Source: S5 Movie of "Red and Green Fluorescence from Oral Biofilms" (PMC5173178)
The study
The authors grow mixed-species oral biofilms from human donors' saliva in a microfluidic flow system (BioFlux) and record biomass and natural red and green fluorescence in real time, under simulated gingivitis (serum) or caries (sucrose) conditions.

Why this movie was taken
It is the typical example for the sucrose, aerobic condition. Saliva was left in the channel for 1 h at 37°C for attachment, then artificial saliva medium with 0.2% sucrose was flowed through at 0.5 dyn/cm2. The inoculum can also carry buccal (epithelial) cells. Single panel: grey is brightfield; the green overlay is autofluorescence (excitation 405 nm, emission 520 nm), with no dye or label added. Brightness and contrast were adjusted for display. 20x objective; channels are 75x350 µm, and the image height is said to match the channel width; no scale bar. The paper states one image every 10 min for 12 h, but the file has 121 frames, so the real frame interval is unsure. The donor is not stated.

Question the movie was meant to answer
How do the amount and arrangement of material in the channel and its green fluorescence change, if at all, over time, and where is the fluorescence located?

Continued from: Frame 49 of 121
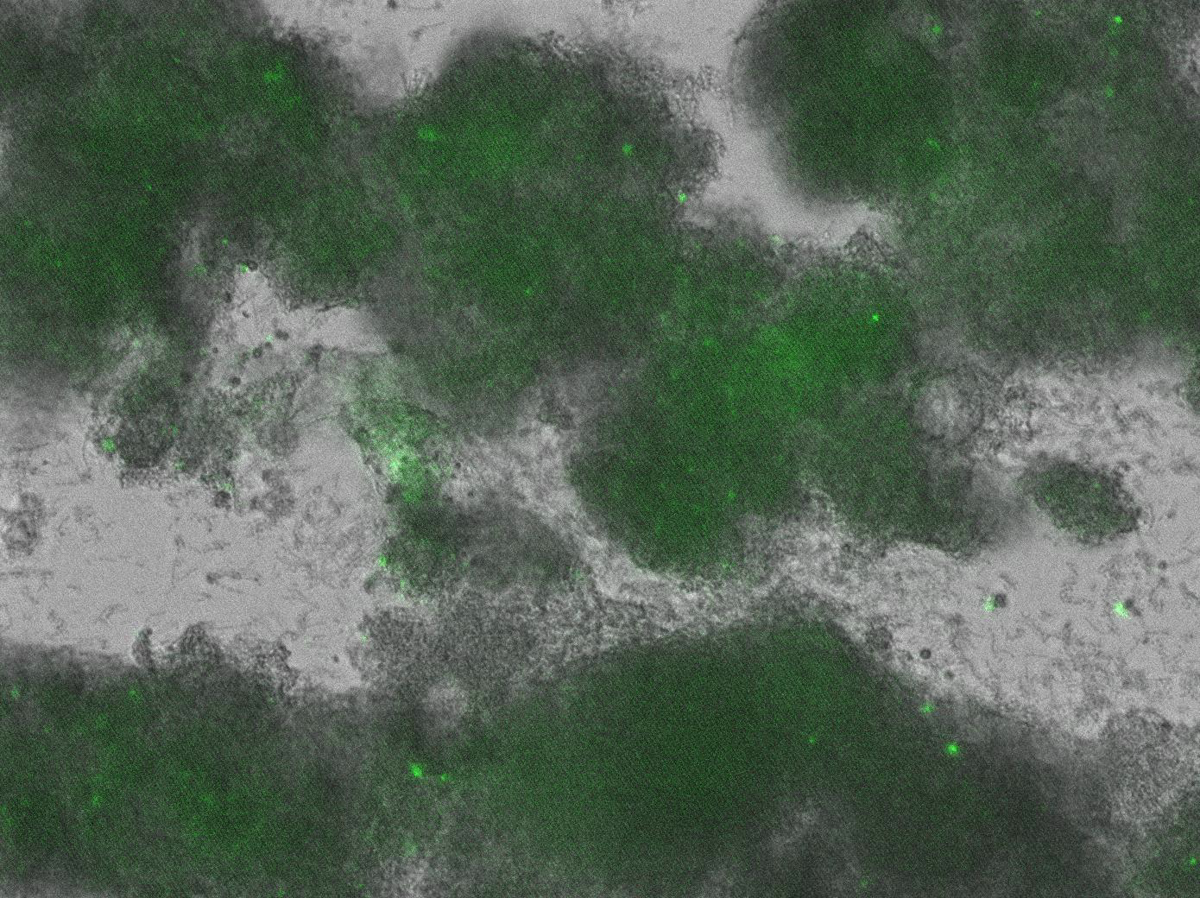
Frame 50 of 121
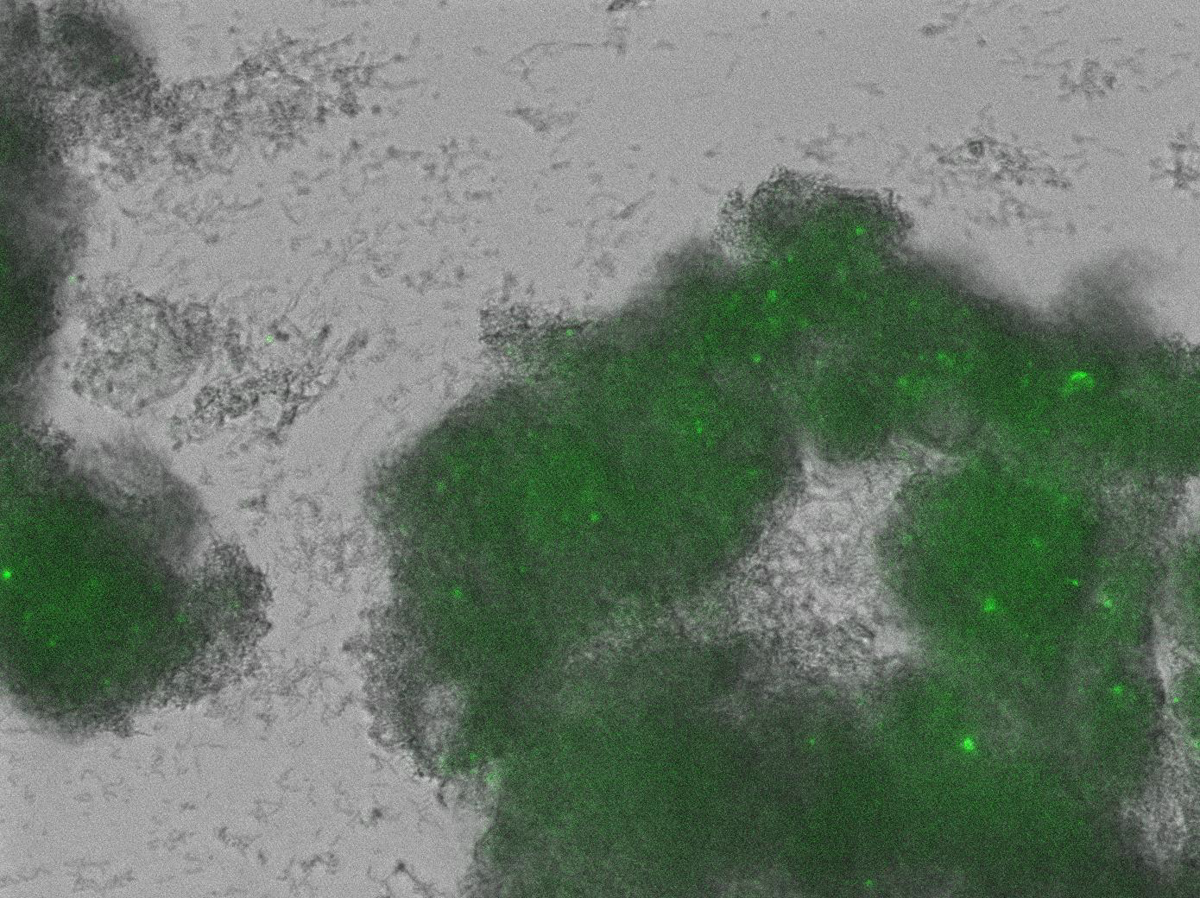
The biofilm sheds again on a large scale: within one interval, thick masses along the upper half and the upstream part of the lower mass disappear, reversing the net gain of the previous interval. The pore, the ring-shaped structure and several fluorescent particles stay almost in place, so this is loss and rearrangement around a firmly held core rather than a shift of the field.

Biomass has also packed onto that core, closing the lane between the upper masses and the lower colony and covering a fluorescent particle that sat on nearly bare wall. Drag on bulky, crowded masses probably overcame their weak attachments, with sticky glucan helping some pieces lodge; whether those pieces slid locally or came from upstream is unclear. Another mass lies at the upstream edge.

Scattered cells, short chains and ragged patches remain on the cleared wall, available for regrowth. They show almost no signal, while diffuse autofluorescence persists in thick biomass, so its loss from cleared areas again reflects removal.

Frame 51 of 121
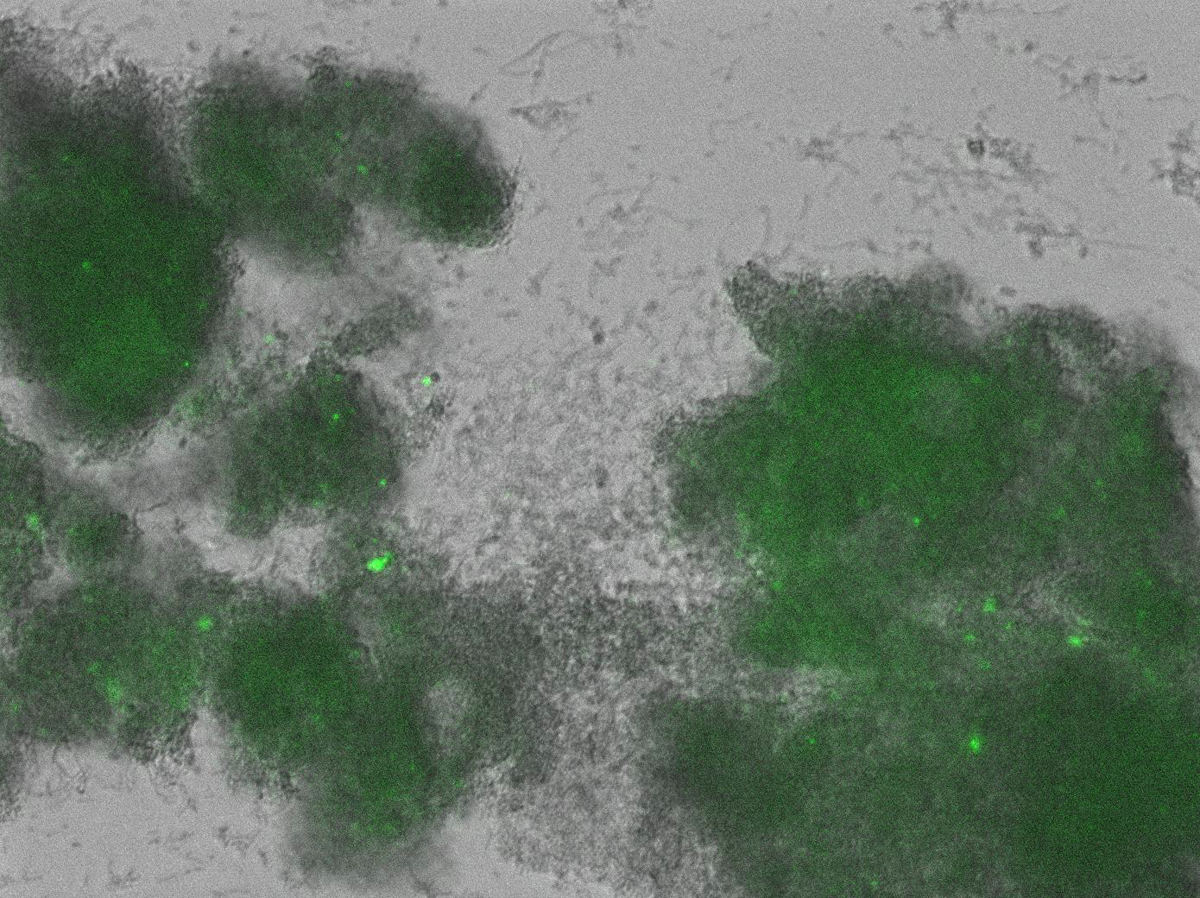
The biofilm's thick core splits this time: the upstream half of the central mass tears away within one interval, while new masses lodge upstream of the gap. A dense carpet of cells, with almost no detectable signal, remains where it stood. The break therefore probably ran through the biofilm, leaving a basal layer on the wall. The lower colony's long-lived pore, now at the edge of the carpet, and two fluorescent particles hold position, so that base is still anchored.

The wider opening that the core enclosed one interval ago is now covered by thick biomass, too quickly for growth; the neighbouring mass probably slid or folded over it. The core's upper part is therefore less firmly held than its base.

Upstream, several lobed masses cover formerly thin patches, although one residual particle remains visible between them. They were probably carried from the upstream edge or beyond, and the residual cells may have helped catch them. Diffuse autofluorescence arrives with these masses and disappears where the core was lost, again following relocated thick biomass.

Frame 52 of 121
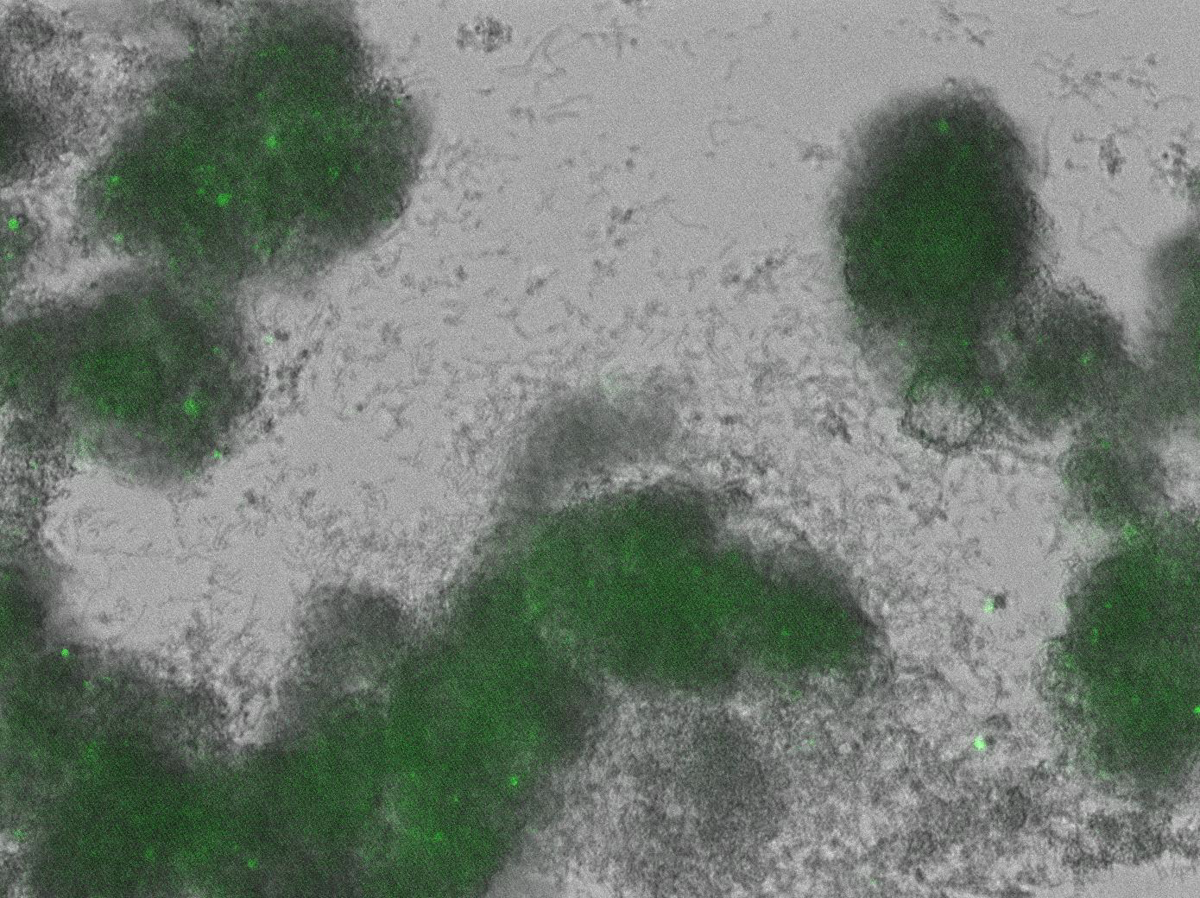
The biofilm's lower colony, which resisted every earlier shedding, now loses most of its thickness within one interval. A grainy carpet of cells remains, and two fluorescent particles stay at almost exactly the same spots, so the base held while the layers above tore away. My earlier view of this colony as firmly held therefore applies to its basal layer, not its bulk. Greater drag on the thick mass probably exceeded cohesion between layers, though impact from passing biomass could have helped.

Other pieces lodge at once: a lobed band now bridges the lower upstream masses and the former core, and a compact oval mass sits partly on wall that was nearly bare. Local sliding and delivery from upstream both remain possible. Upstream masses also rearrange, opening a patch of sparse cells.

Diffuse autofluorescence disappears over the exposed carpet but persists in the thick masses, so the detectable signal came largely from the overlying biomass. The very dense oval is comparatively dim, consistent with light attenuation or a different composition.

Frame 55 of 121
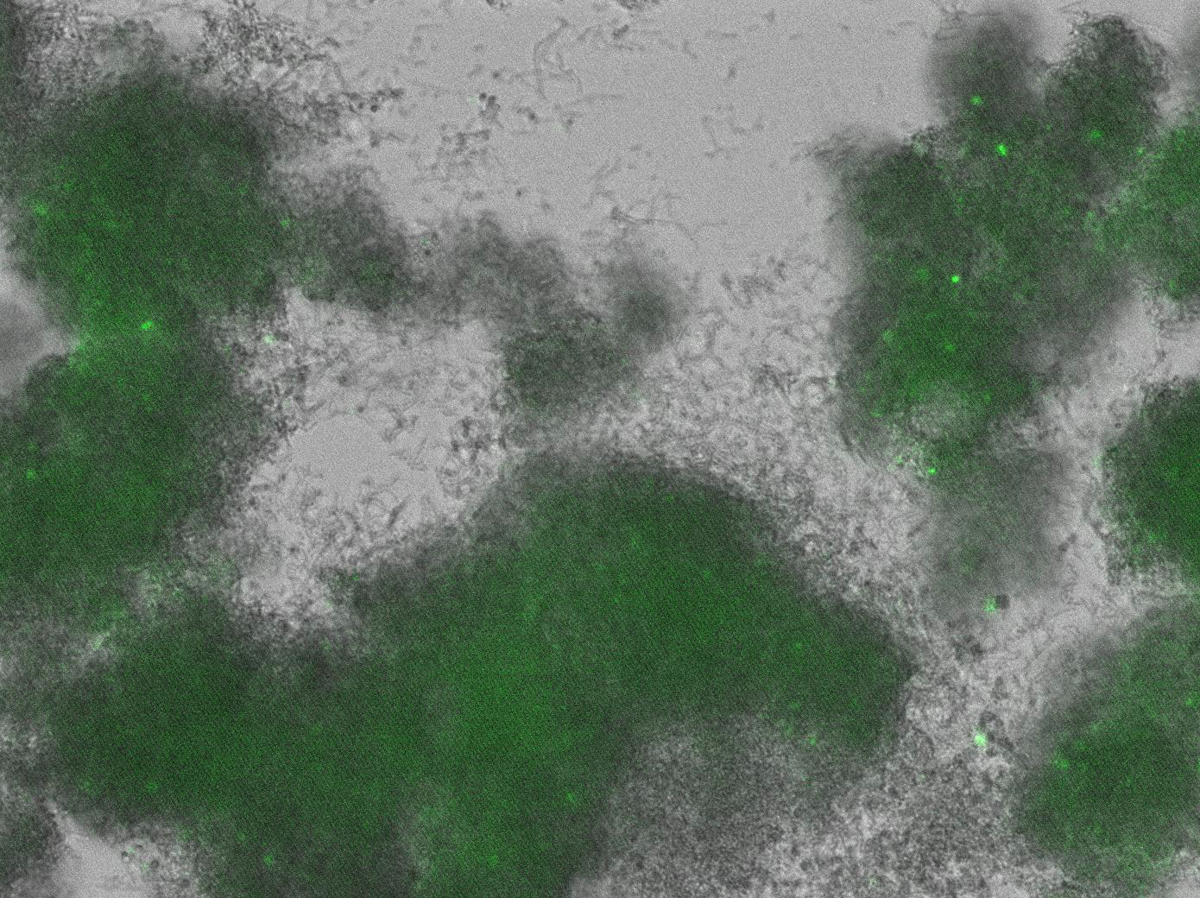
The biofilm moves in stick-slip fashion: thick masses slide over an anchored basal layer, creep, then give way. The two upstream masses jump roughly 45–55 µm downstream by frame 53, carrying their embedded fluorescent particles, then creep only about 10–15 µm by frame 54. A small particle stays fixed as the lower mass passes over it and is exposed again at frame 55, when these masses have been displaced or replaced by a broader one. Slip therefore probably occurs between the mass and residual cells, supporting layered failure.

Downstream, a thick mass disappears at frame 53, leaving a grainy carpet; the dense oval holds until frame 55, when a lobed cluster occupies its place. The lower band, by contrast, broadens gradually and its tip advances only about 12 µm over three intervals, consistent with growth, spreading under drag, or both. The carpet's two particles stay put.

Diffuse autofluorescence still follows thick biomass; the carpet and thin lobes remain nearly dark.

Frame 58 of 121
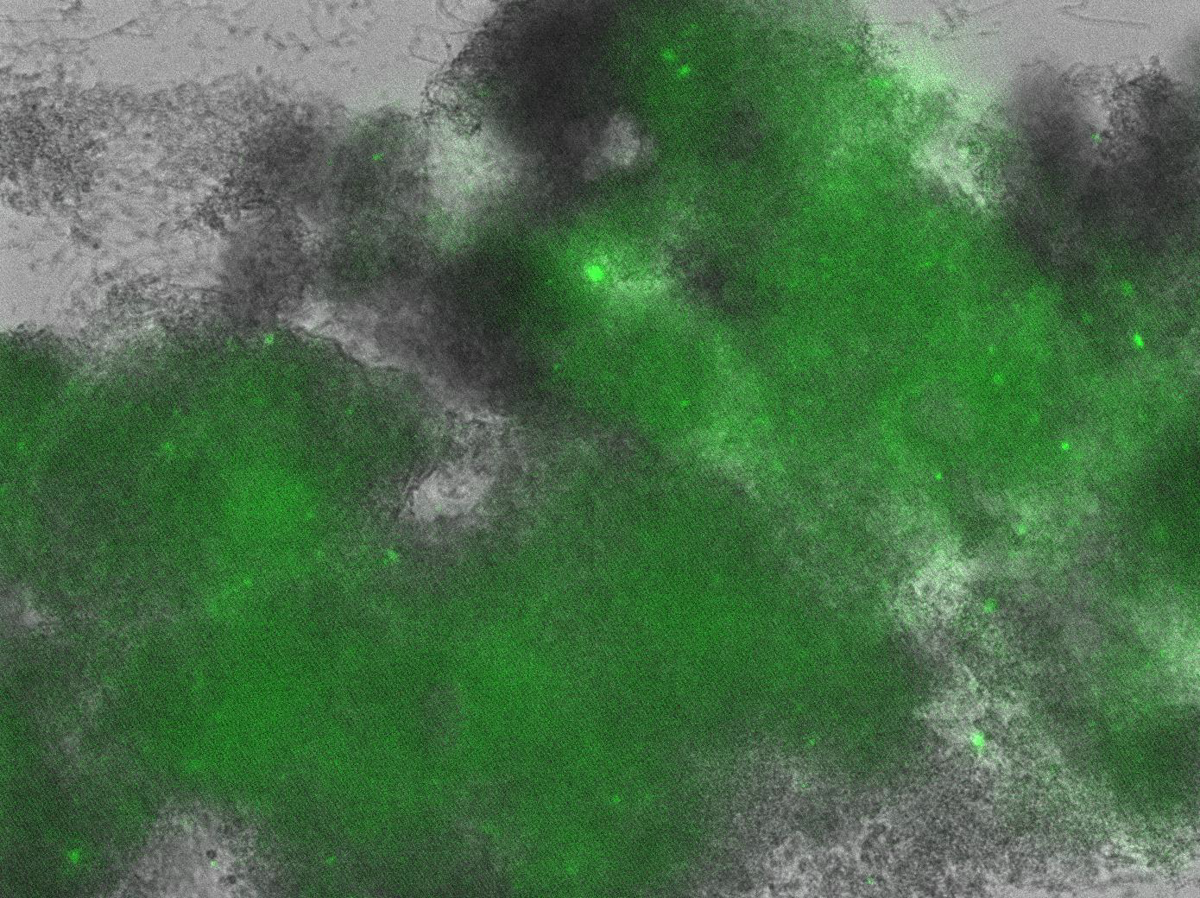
The slow slide turns into a runaway. The upper upstream mass moves roughly 40 µm downstream by frame 56, then about 110 µm by frame 57, sweeping over the thin lobes. By frame 58 thick biomass spans the gap to the downstream cluster, and the upstream mass has nearly filled the open patch beside the lower band, leaving a small pore. Drag probably grows as masses crowd the lumen and narrow the remaining flow path, while residual cells and neighbouring masses catch some pieces.

At frame 58 the upper biomass appears to be still moving: its fluorescence lies about 40 µm downstream of its dark outline and over clear gaps, as expected if it slid between the two exposures. In the companion recording of red emission from this same field, its particles lie another 10–20 µm downstream, while one in the lower band is unshifted. Those unlit dark zones are therefore not evidence of non-fluorescent biomass.

The carpet's two particles hold, and the lower colony's old pore shows through the band at its original place, so the base remains anchored. The band also looks brighter, perhaps from thickening or scattered light from neighbours.

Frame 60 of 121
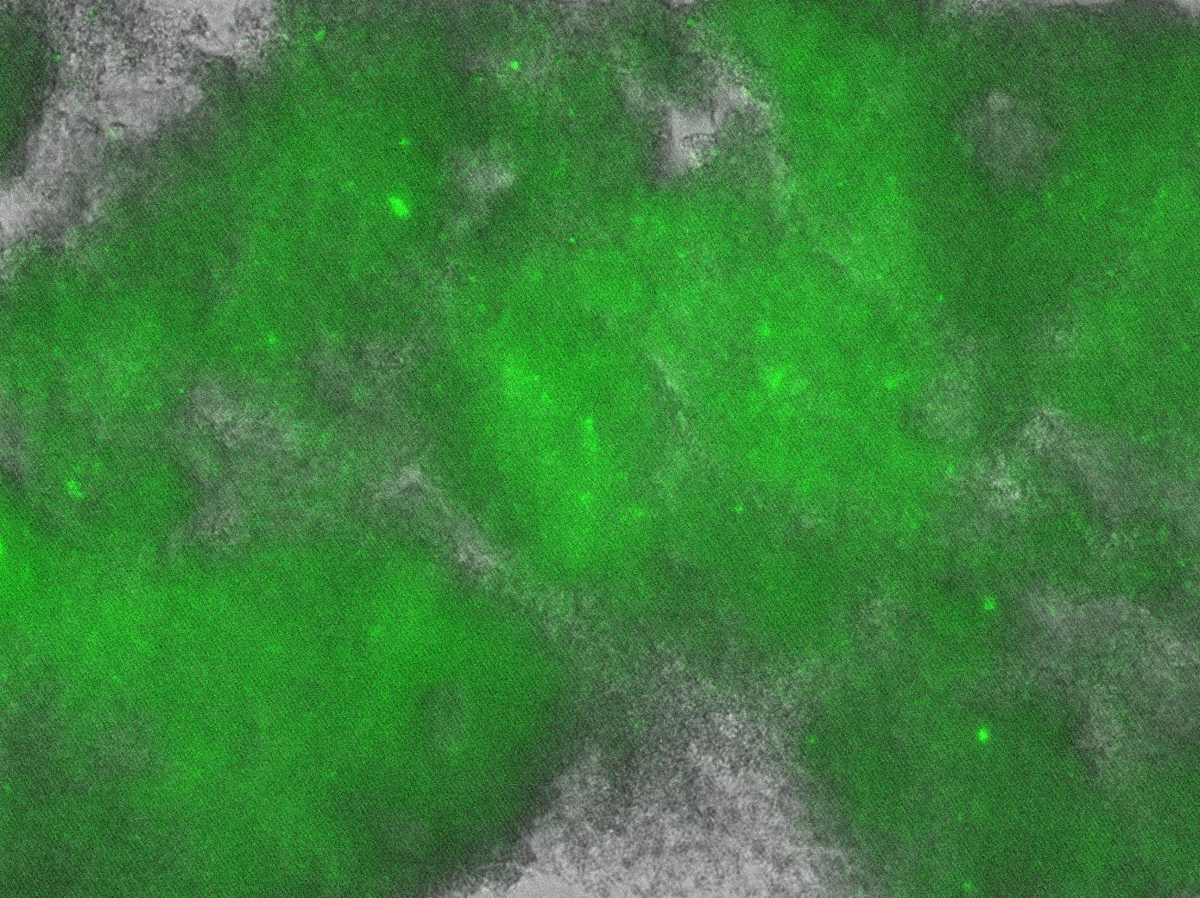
The biofilm now jams across most of the channel, with arrivals and packing outpacing loss. By frame 59, thick masses cover nearly all the exposed upper wall, while rearrangement widens the pore into a nearly bare gap and clears another at the lower edge, so the basal layer does not survive or attach everywhere. By frame 60, biomass fills the pore and part of the lower gap; the rest holds only a grainy cell layer. This is too quick for growth and probably reflects sliding and capture from upstream, with crowded masses bracing one another. The carpet's two particles keep their places as biomass spreads around and over them.

Diffuse autofluorescence now matches the thick masses in both views, supporting motion as the cause of the earlier mismatch. It then brightens from frame 59 to 60 while remaining weak over the gaps, so a uniform background increase is unlikely. Stacking could add emitters through depth; a flavin or redox change is possible but untested.

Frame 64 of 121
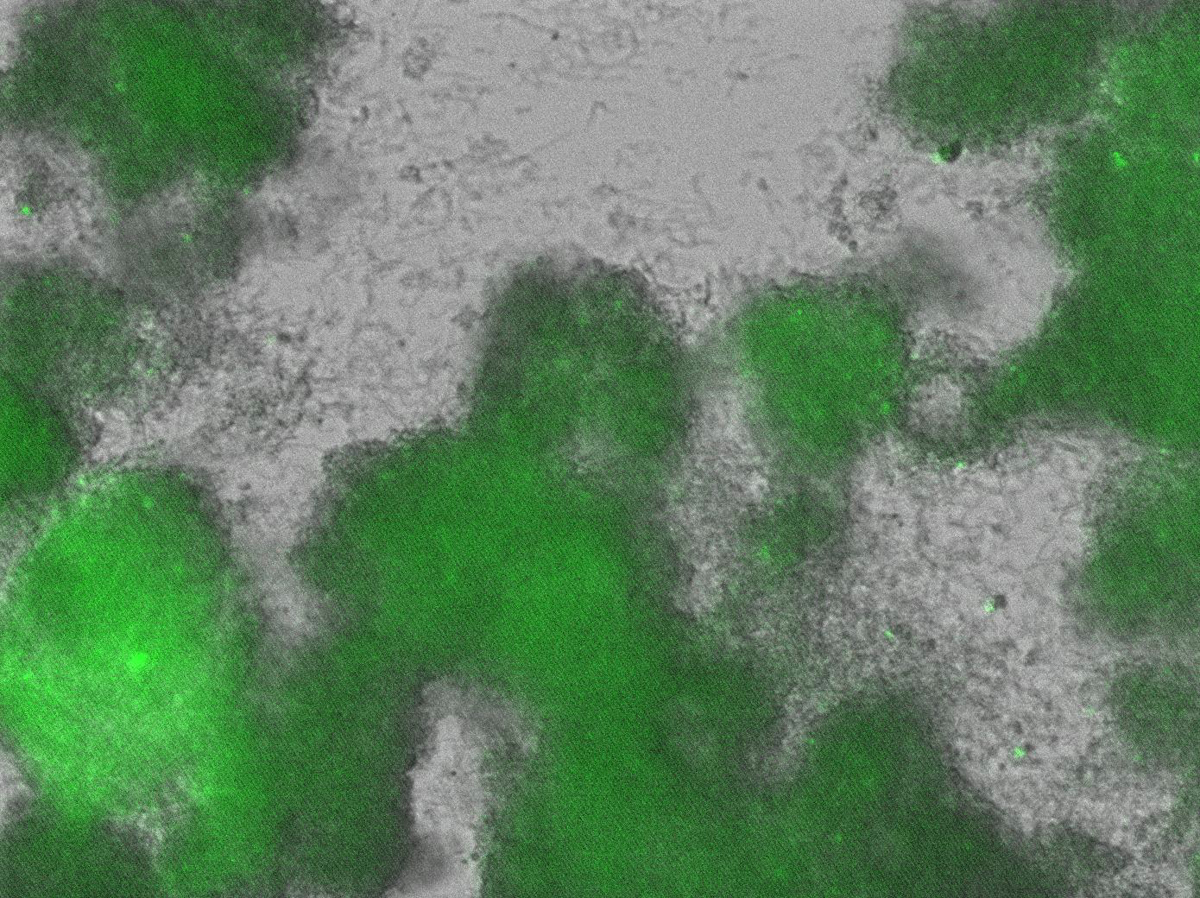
The jam holds for two intervals, then fails. Through frame 62 the packed biofilm barely moves: a fluorescent particle in its upper mass creeps about 10 µm downstream, while a carpet particle stays fixed. By frame 63 the upper central masses have torn away, and the lower mass, with what looks like its old pore, slides about 70 µm downstream, then about 20 µm more by frame 64. That carpet particle shifts too, by about 14 µm. Part of the long-held base has therefore yielded. The channel height spanned by biomass had probably narrowed the flow path, raising drag and upstream pressure until attachment gave way.

What remains is uneven. Sparse cells and short chains dot the upper wall, while a grainy carpet persists below, so the break ran close to the wall in some places and within the biofilm in others. A ring-shaped structure and the carpet's other particle keep their places, marking anchored material.

By frame 64 a new oval mass has lodged upstream, too quickly for growth. It is much brighter than its dense neighbours, so thickness, composition or metabolic state could differ. Many other masses are now dimmer than the jam, consistent with lost stacking or scattered light, while exposed cells remain nearly dark.

